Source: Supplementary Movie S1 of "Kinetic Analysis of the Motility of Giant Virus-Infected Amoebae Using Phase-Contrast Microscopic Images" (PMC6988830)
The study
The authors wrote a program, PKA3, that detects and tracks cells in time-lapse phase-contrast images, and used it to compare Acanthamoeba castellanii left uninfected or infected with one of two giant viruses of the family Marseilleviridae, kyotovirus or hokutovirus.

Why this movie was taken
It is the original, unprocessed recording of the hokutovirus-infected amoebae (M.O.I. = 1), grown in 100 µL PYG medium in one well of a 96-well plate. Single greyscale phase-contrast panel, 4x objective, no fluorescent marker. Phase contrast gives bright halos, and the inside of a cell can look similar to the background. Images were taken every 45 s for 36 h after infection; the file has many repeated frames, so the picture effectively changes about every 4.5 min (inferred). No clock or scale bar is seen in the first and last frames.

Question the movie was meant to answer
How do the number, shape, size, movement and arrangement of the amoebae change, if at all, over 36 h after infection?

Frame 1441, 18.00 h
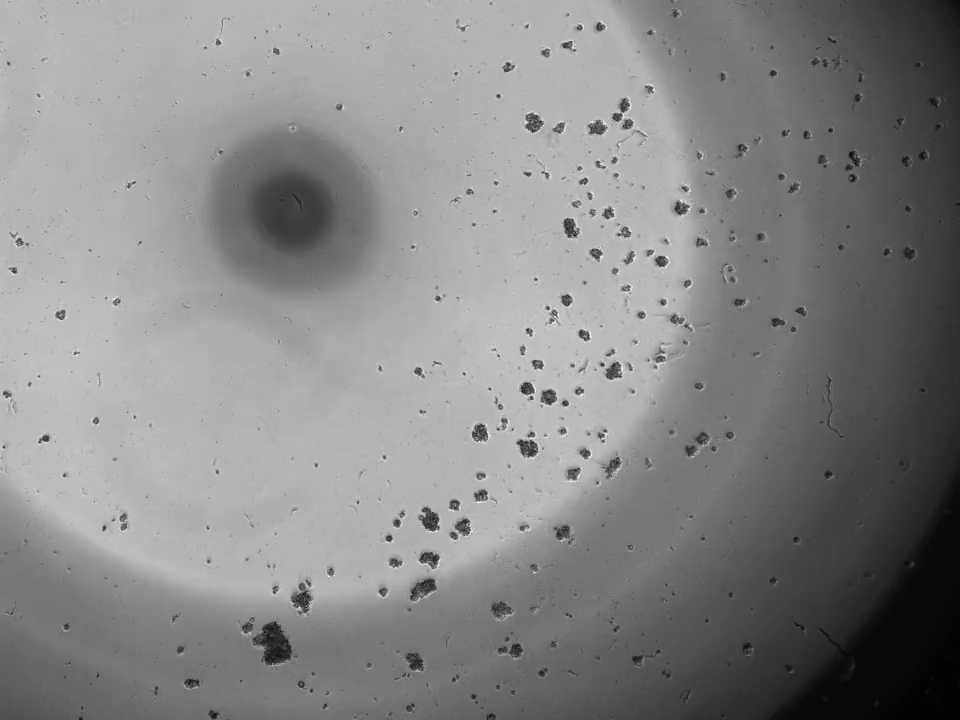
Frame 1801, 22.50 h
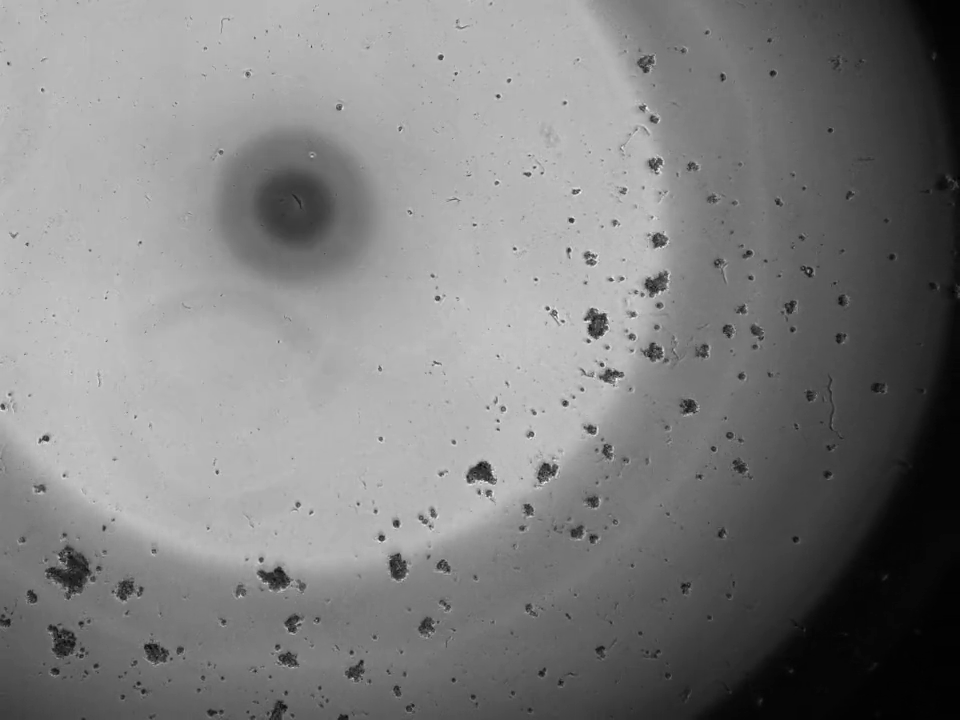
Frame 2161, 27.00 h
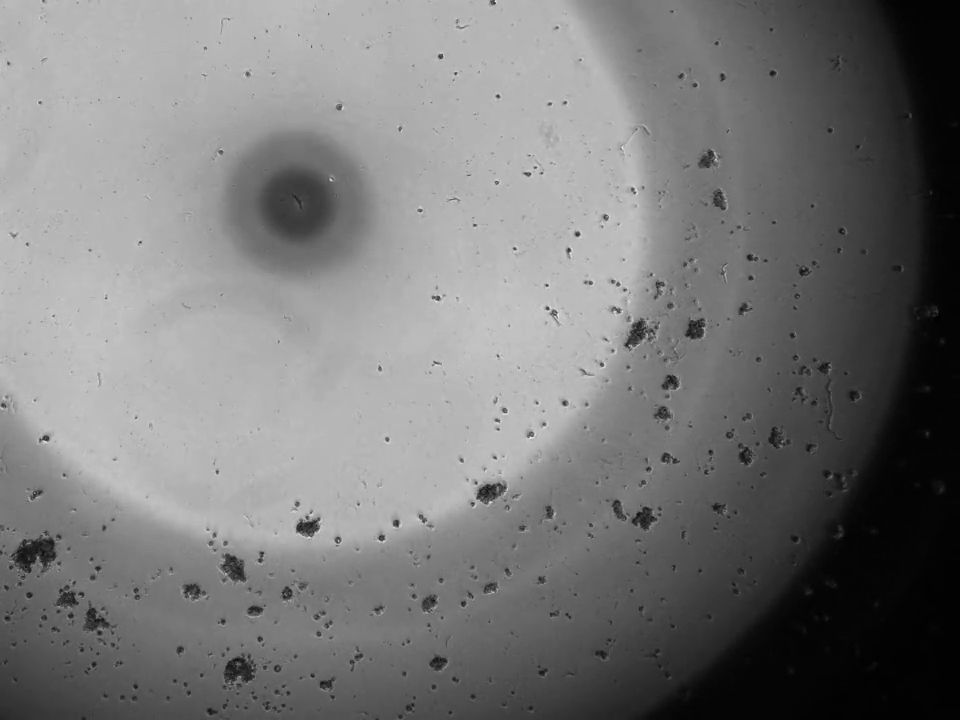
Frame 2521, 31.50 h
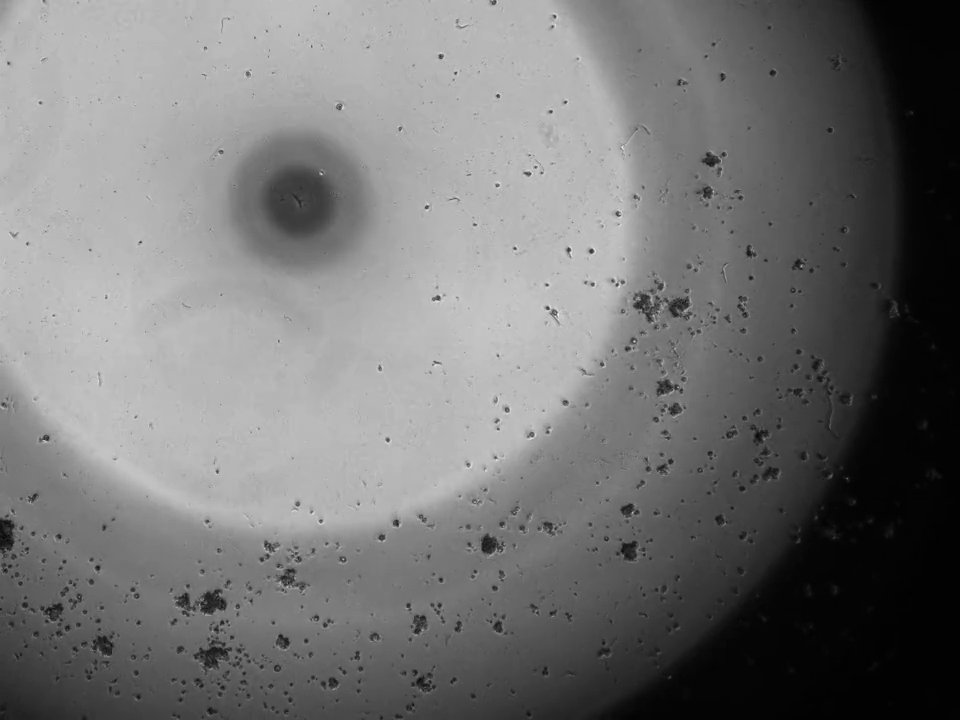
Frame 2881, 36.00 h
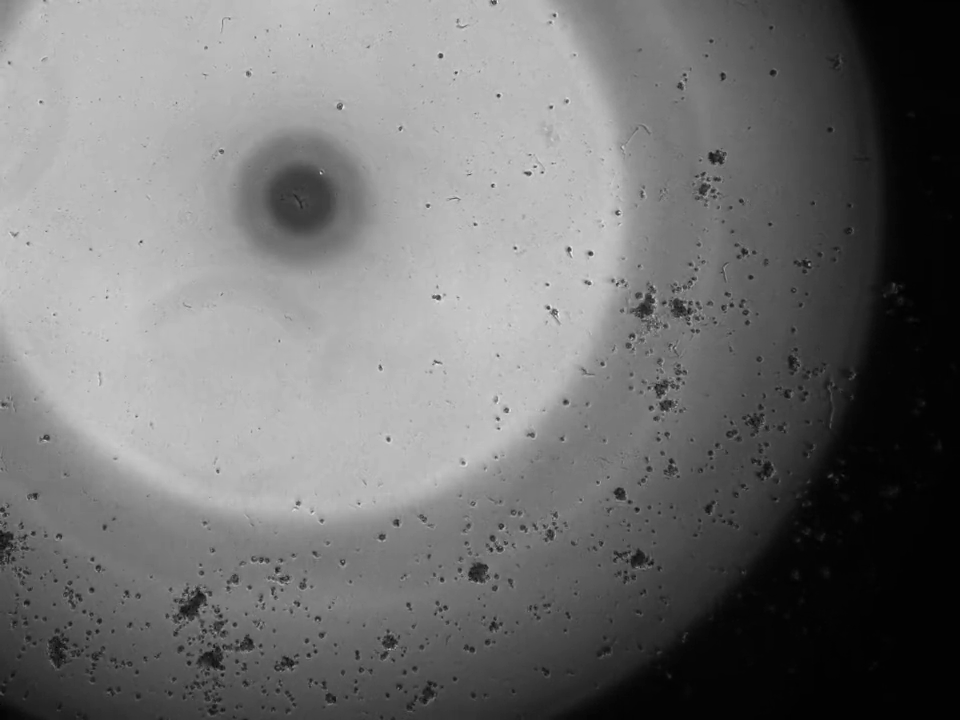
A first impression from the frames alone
Clumps of infected amoebae keep moving and changing outline late in infection while single round cells beside them stay put. Seen: from about 20-22 h to 36 h, clumps shift and change outline between pictures, while most neighbouring singles hold position (notes: roughly four in five clumps move versus one third of singles over half an hour). Individual crawling has almost disappeared by then. Inference: a minority of still-motile members, perhaps uninfected or late-infected amoebae, pull rounded infected ones, so the clump works as a composite crawler. Other work suggests that non-rounded members move hokutovirus bunches (PMC7966940), but the carriers are not resolved here. The alternative is that clumps stand higher in the liquid and catch weak flow better than flat, attached singles.

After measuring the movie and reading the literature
Clumps of infected amoebae keep moving late
In one well of hokutovirus-infected amoebae, most clumps went on shifting and changing shape until 36 hours after infection, while most single round cells near them stayed still; what drives the clumps was not seen.

The cause of the movement cannot be settled from this movie: there are no tracer beads, no actin inhibitor, no viral marker, and single members of clumps are not resolved. There is also only one hokutovirus well, since Movie S4 is an enlarged crop of it.

What is seen is firm. Over 30 min, 19 of 20 clumps moved more than 3 pixels at 22 h, 20 of 23 at 28 h and 13 of 16 at 35.4 h (9 of 20 at 34 h), against 21 of 60, 20 of 94 and 15 of 106 round singles (14 of 101 at 34 h). Image drift is too small to matter. Clump travel slows from 11.5 to 4.3 pixels. The split is not absolute: among clumps with a single within 50 pixels, the clump moved and the single stayed in 125 of 203 pairs before 28 h and 153 of 270 after. Clumps visibly stretch, merge and bud. Texture matching supports internal rearrangement, with larger clumps than controls, whereas outline overlap did not discriminate.

Why do they move? Distant clumps are uncorrelated and size hardly matters, which argues against flow across the whole field. Yet at 22-24 h, moving clumps and moving neighbours of every size share direction within 90 pixels (cosine 0.39-0.47), fading to between -0.02 and 0.18 by 30-36 h. Near pairs do not close in on each other, so attraction does not explain it. Weak local flow, or the directional bias reported in the paper, could. I still favour a dwindling set of motile members pulling rounded ones, because deformation and travel continue after shared direction fades, but only at about 60%. 'Crawler' is too strong: steps are nearly random.

Shedding is weaker than I first reported. Most 'new' still singles were re-detections; of 13 truly new ones, 8 appeared at a clump edge, against 19 of 344 standing singles. In the kyotovirus well, the few large aggregates also moved, so nothing here is specific to hokutovirus.

The source paper reports bunching, dissolution by 36 h, falling average step and direction bias, but does not separate clumps from singles. The same group's later paper already states that hokutovirus bunches move prominently, apparently by non-rounded cells, and later collapse (PMC7966940). What is left is a count and time course from one well.

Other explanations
1. Weak local flow moving loosely attached clumps and cells, alone or added to crawling: about 20% as main cause, most plausible before 26-30 h. For: shared direction of all mover classes; near clump pairs keep their spacing (mean change 0.44 px), unlike mutual attraction; 58 of 81 clump windows went the same way round at 22-24 h. Against: no shared direction across the field, little effect of clump size, rearrangement inside clumps, movement continuing after 30 h.
2. Rounded infected members themselves keep pulling while in contact: about 12%; needs a viral marker.
3. Passive loosening as cells die: about 4%; fits shedding, not travel and re-merging.
4. Segmentation and linking artefact as the whole effect: about 4%; contour jumps are real, but travel is visible in raw frames and grows over 2 h.

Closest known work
PMC7966940 (opened at passages), nearest: same virus, host and group. 'We noted the prominent movement of bunches induced by hokutovirus infection. Therefore, developing bunches appear to move using non-rounded cells and capture healthy amoeba cells'; bunches collapsed and round cells dispersed by 48 h. Same observation and mechanism, as an inference. Left as new: only the clump/single counts and the 22-36 h time course in one well.
PMC6543897 (opened): hokutovirus bunches hold normal and infected cells; no movement in passages read.
PMC6336878 (opened): tupanvirus bunches mix infected and uninfected cells and disaggregate by 32 h.
PMC11285858 (opened): suggests uninfected trophozoites disperse attached infected cells.
PMC8552732 (opened): leaves out hokutovirus because single cells in aggregates cannot be identified.
PMC7568532 (opened): mostly sessile Caulobacter rosettes propelled by a few motile members; an analogue.

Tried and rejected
Outline overlap: static controls changed as much. Shedding rate from 71 'new' singles: mostly re-detections, withdrawn and replaced by 8 of 13. Mutual attraction as the cause of shared direction: pair distance does not shrink. Global flow: distant clumps uncorrelated, but local flow remains open. Kyotovirus as negative control: its few large clumps moved too. Video_4 as replicate: same well. Sustained directed crawling: persistence too low. Figs S1-S2: not displayable.

